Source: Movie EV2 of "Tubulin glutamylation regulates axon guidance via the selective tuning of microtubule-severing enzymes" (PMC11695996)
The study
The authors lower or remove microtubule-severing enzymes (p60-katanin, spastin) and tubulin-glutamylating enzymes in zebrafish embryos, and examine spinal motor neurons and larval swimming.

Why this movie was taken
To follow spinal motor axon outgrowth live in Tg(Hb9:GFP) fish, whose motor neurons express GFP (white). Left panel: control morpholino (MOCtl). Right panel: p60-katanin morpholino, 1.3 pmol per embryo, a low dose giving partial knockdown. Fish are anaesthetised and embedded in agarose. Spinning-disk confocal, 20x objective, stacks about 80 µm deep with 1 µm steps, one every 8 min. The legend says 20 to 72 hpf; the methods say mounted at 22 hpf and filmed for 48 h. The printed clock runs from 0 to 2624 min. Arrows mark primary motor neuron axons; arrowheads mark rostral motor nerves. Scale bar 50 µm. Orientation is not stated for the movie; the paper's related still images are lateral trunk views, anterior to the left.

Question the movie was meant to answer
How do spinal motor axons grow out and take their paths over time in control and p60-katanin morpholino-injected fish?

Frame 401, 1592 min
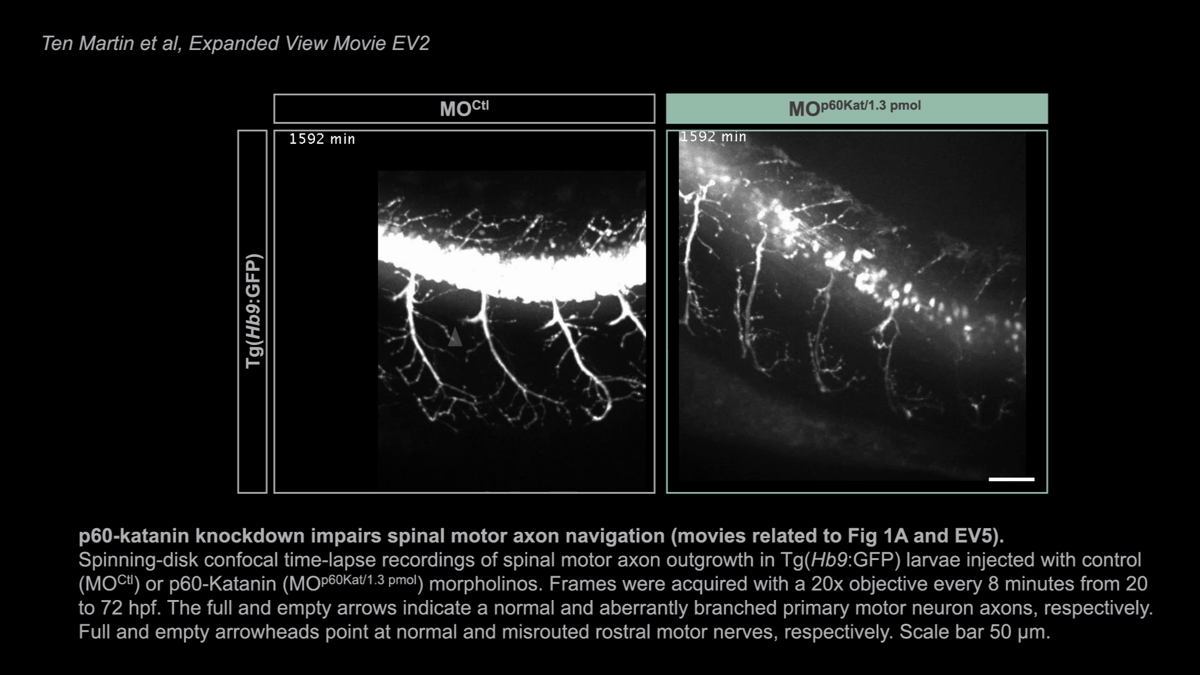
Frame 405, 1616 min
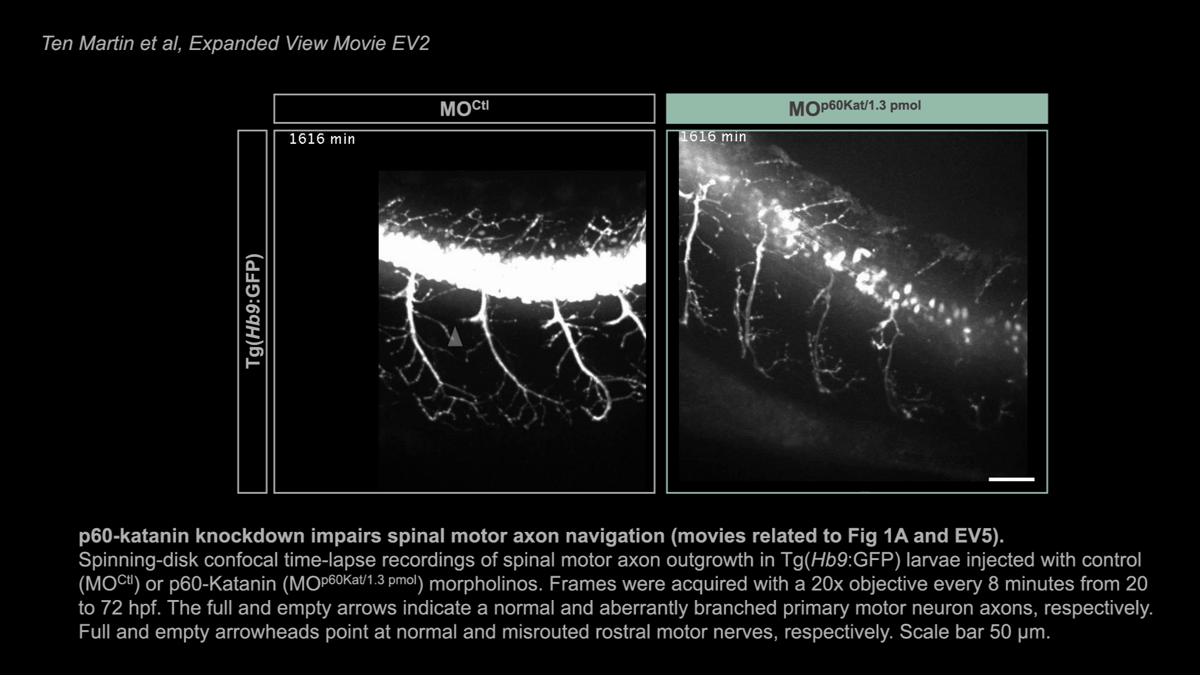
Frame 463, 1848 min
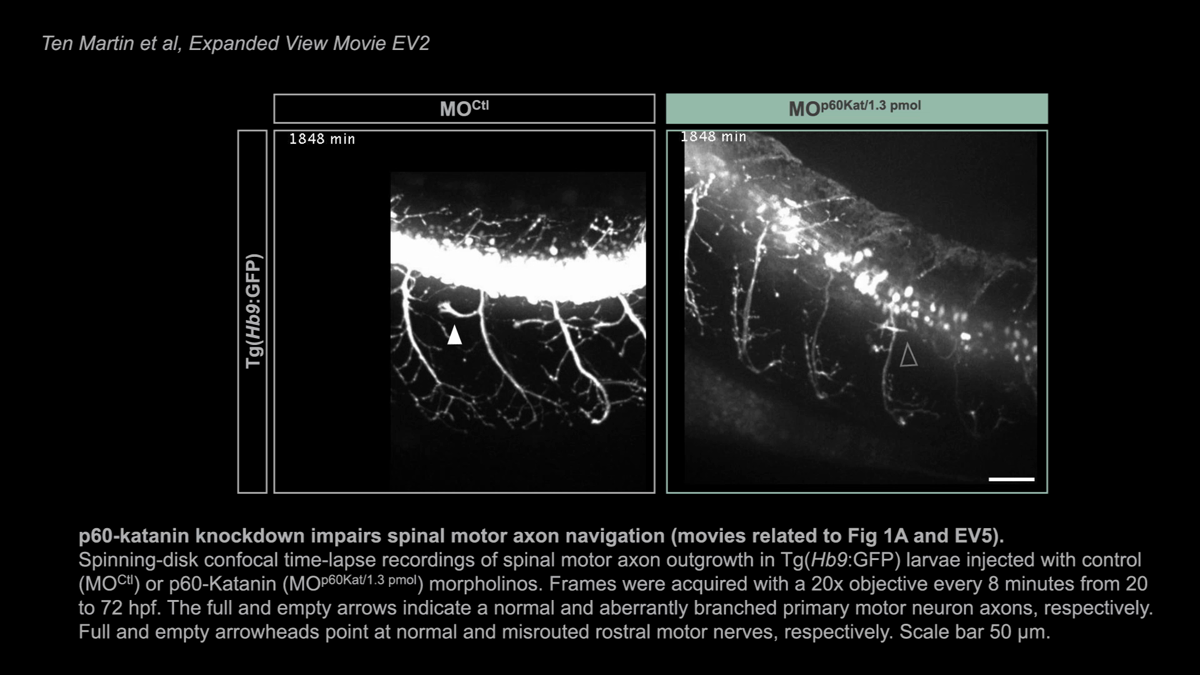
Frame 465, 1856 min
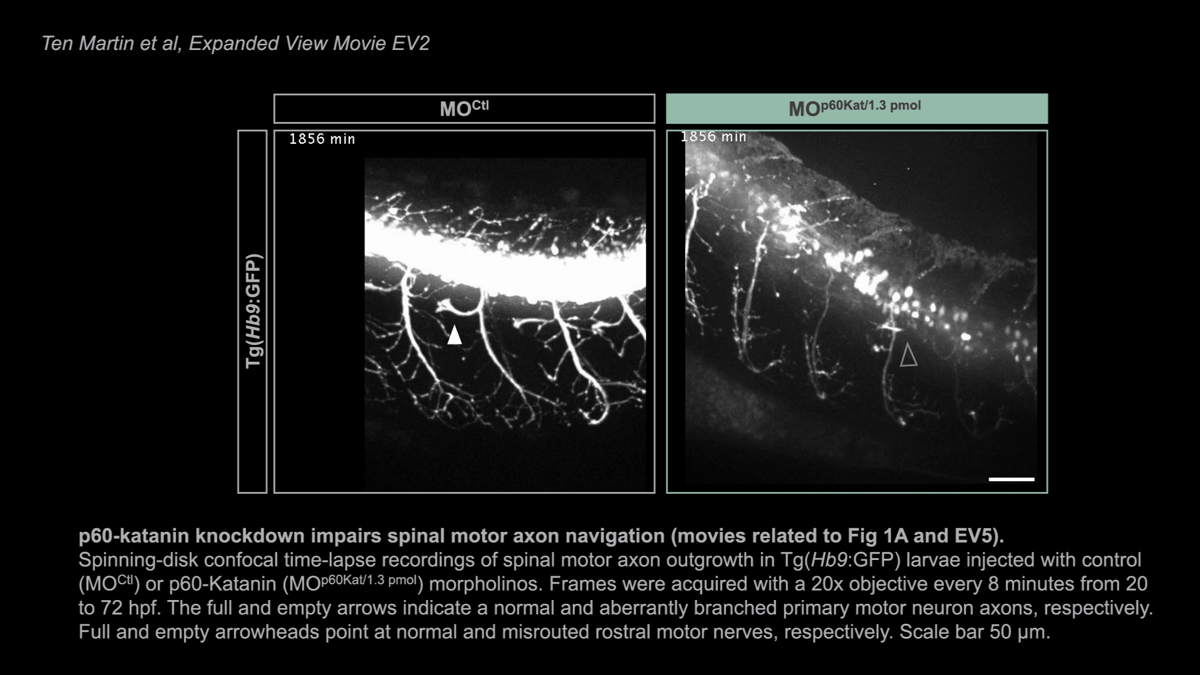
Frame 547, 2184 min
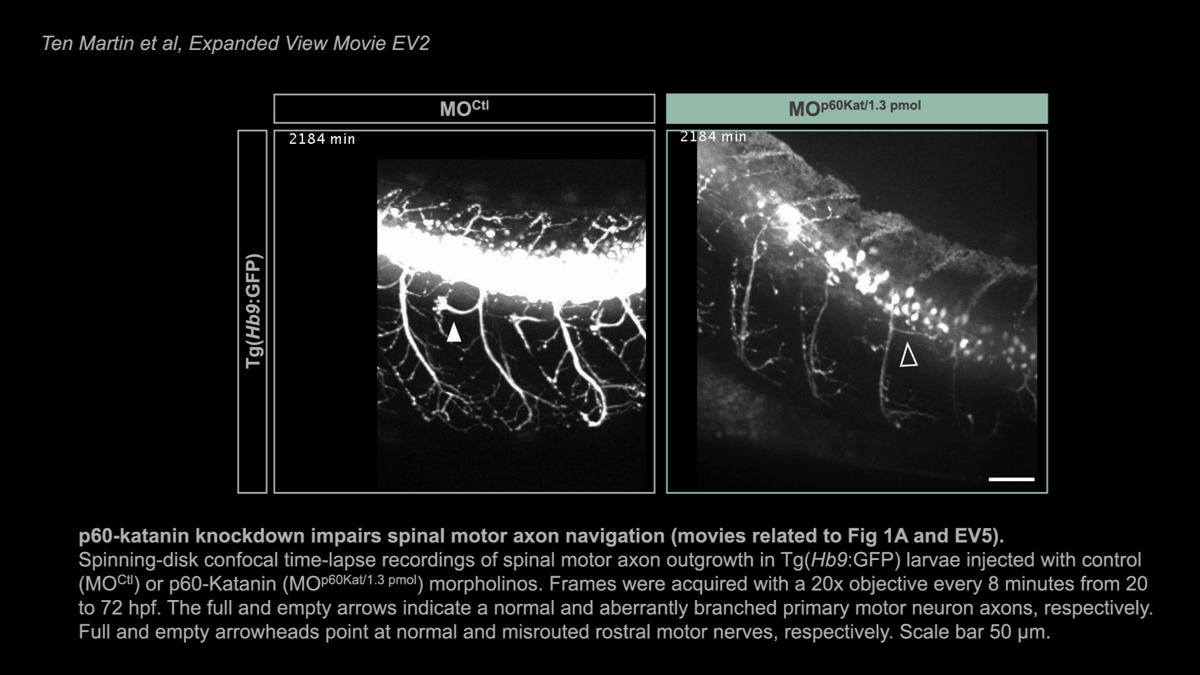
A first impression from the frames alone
A waiting rostral branch changes sides: the fan crosses its own shaft, the caudal side grows and the rostral side disappears. Seen: the fan stays on the rostral side for many hours. It then swings against the shaft, crosses it from about 1800 min and extends roughly 45 µm caudally by about 2024 min, while the rostral part shrinks to almost nothing. The gain and loss are roughly reciprocal, so this looks like reallocation of growth rather than stalling. Inference: with less severing, microtubules may fail to hold the first side chosen, or the growth cone may misread a cue at the shaft. Established: spastin-depleted fish show a similar caudal turn, but normal dorsal nerves also leave caudally here, so this could be a dorsal nerve beside a failed rostral one.

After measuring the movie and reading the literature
Nerve branch crosses its trunk, grows tail-ward
In one nerve of one zebrafish embryo with reduced katanin, bright branch material that sat on the head-ward side for hours passed across the nerve, grew about 44 µm tail-ward and faded from its first side; tail-ward misrouting is already reported by the authors and a live version is known for spastin, so only the step-by-step route is new, and which nerve it is stays undecided.

What could not be tested comes first. Every motor neuron carries GFP and depth is projected, so no single axon can be followed; no marker separates dorsal from rostral nerve; and one nerve cannot show that less katanin caused the event.

What is seen is sound. Secondary motor axons share a shaft out of the cord and then sort into nerves. In control fish a bright stub forms on the rostral side of each shaft and lengthens rostrally. Measured with shaft-following windows, the rostral signal persists in 3 of 3 controls. In the morphant, the third shaft carries a comparable rostral fan, which is drawn against the shaft, crosses it at about 1824-1848 min and becomes a thin caudal process some 44 µm long by about 1976-2024 min. Rostral signal falls from 2191 to 316, caudal signal rises from 429 to 2279, and the centroid moves from -7.5 to +3.8 µm. This is 1 of 2 morphant hemisegments measured; EV1 shows no such crossing.

Several measurements speak against a balanced reallocation. Caudal gain leads rostral loss by about two hours, step changes are uncoupled, and total signal peaks during crossing and then falls. A bright tip passing through, or two overlapping axons, fits better. A neighbouring morphant fan fades with no crossing, by eye only; its window measurement was flat because cord cells filled it.

Identity is the weakest point. The authors' arrowhead says misrouted rostral nerve, and the branch height agrees with control rostral nerves. Yet in the fixed figures misrouted rostral nerves run well below the cord, while misguided dorsal nerves at this dose appear as caudal stubs nearer it and are commoner. Normal dorsal nerves also leave caudally, and this tip later curls dorsally. I put rostral misrouting at about 50% and a dorsal nerve beside a failed rostral one at about 37%.

The outcome is published: the source paper describes, counts and illustrates caudally targeted rostral nerves with this movie. Its authors call these movies very limited for growth cone dynamics. In spastin morphants a live caudal turn at the choice point was reported in 2018. What is left is the order of events in one nerve: correct side, crossing, delayed loss. I rate it a new case of a known kind. Sparse labelling of single secondary axons in katna1 mutants, with depth kept, would show whether one tip crosses or two axons swap.

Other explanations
(1) A dorsal nerve, normal or misguided, leaving caudally beside a failed rostral nerve, about 37%. For: EV1's control dorsal nerve leaves caudally just under the cord; Fig. 3A at the same dose shows misguided dorsal nerves as caudal stubs between cord and rostral-nerve level; misguided dorsal nerves are commoner (about 5-6 against about 2 rostral per 24 hemisegments, read from Fig. 3B,C); the tip curls dorsally; the neighbouring fan fades without crossing (by eye). Against: bright material is continuous across the shaft; branch height; no clear join to the dorsal oblique nerve.
(2) Two rostral axons at different depths, one withdrawing and one extending caudally, about 10%. For: the lag and lack of step coupling. Against: smooth passage of the centroid through the shaft.
(3) Drift, focus, repeats or display artefact, under 3%. Shaft position moves about 5 px over the whole run, local saturation 0-6 pixels, and control shafts show no such change. Control cord and nerves are display-saturated, which limits intensity comparison between panels.

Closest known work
PMC6141775 (opened, passages): spastin ATG1 morphants, live Tg(Hb9:GFP) imaging at 40-72 hpf in 32 hemisegments in all: 'As they reached this key intermediate target, a contingent of sMN axons contributing to the rostral nerve turned in the opposite direction and grew caudal'; 39% of hemisegments in fixed larvae. Same: reporter, nerve class, live caudal turn after loss of a severing enzyme. Left as new: in katanin, rostral material first waits, then crosses the shaft, with later loss of the first side, in one hemisegment. PMC11695996 (source, opened): same outcome and movie. PMC3549987 and PMC10464982: abstracts seen only, more distant.

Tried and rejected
First kymograph took in cell bodies and the arrowhead overlay; the second let the shaft into the caudal window. Automatic tip tracing failed after 1950 min, so length is by eye. Automatic row finding was noisy. The window test on morphant shaft 2 was uninformative, swamped by cord cells. Looked for a join between the caudal tip and the dorsal oblique nerve: approach, no clear link. Looked for the crossing in 3 controls, 1 morphant neighbour and EV1: none.

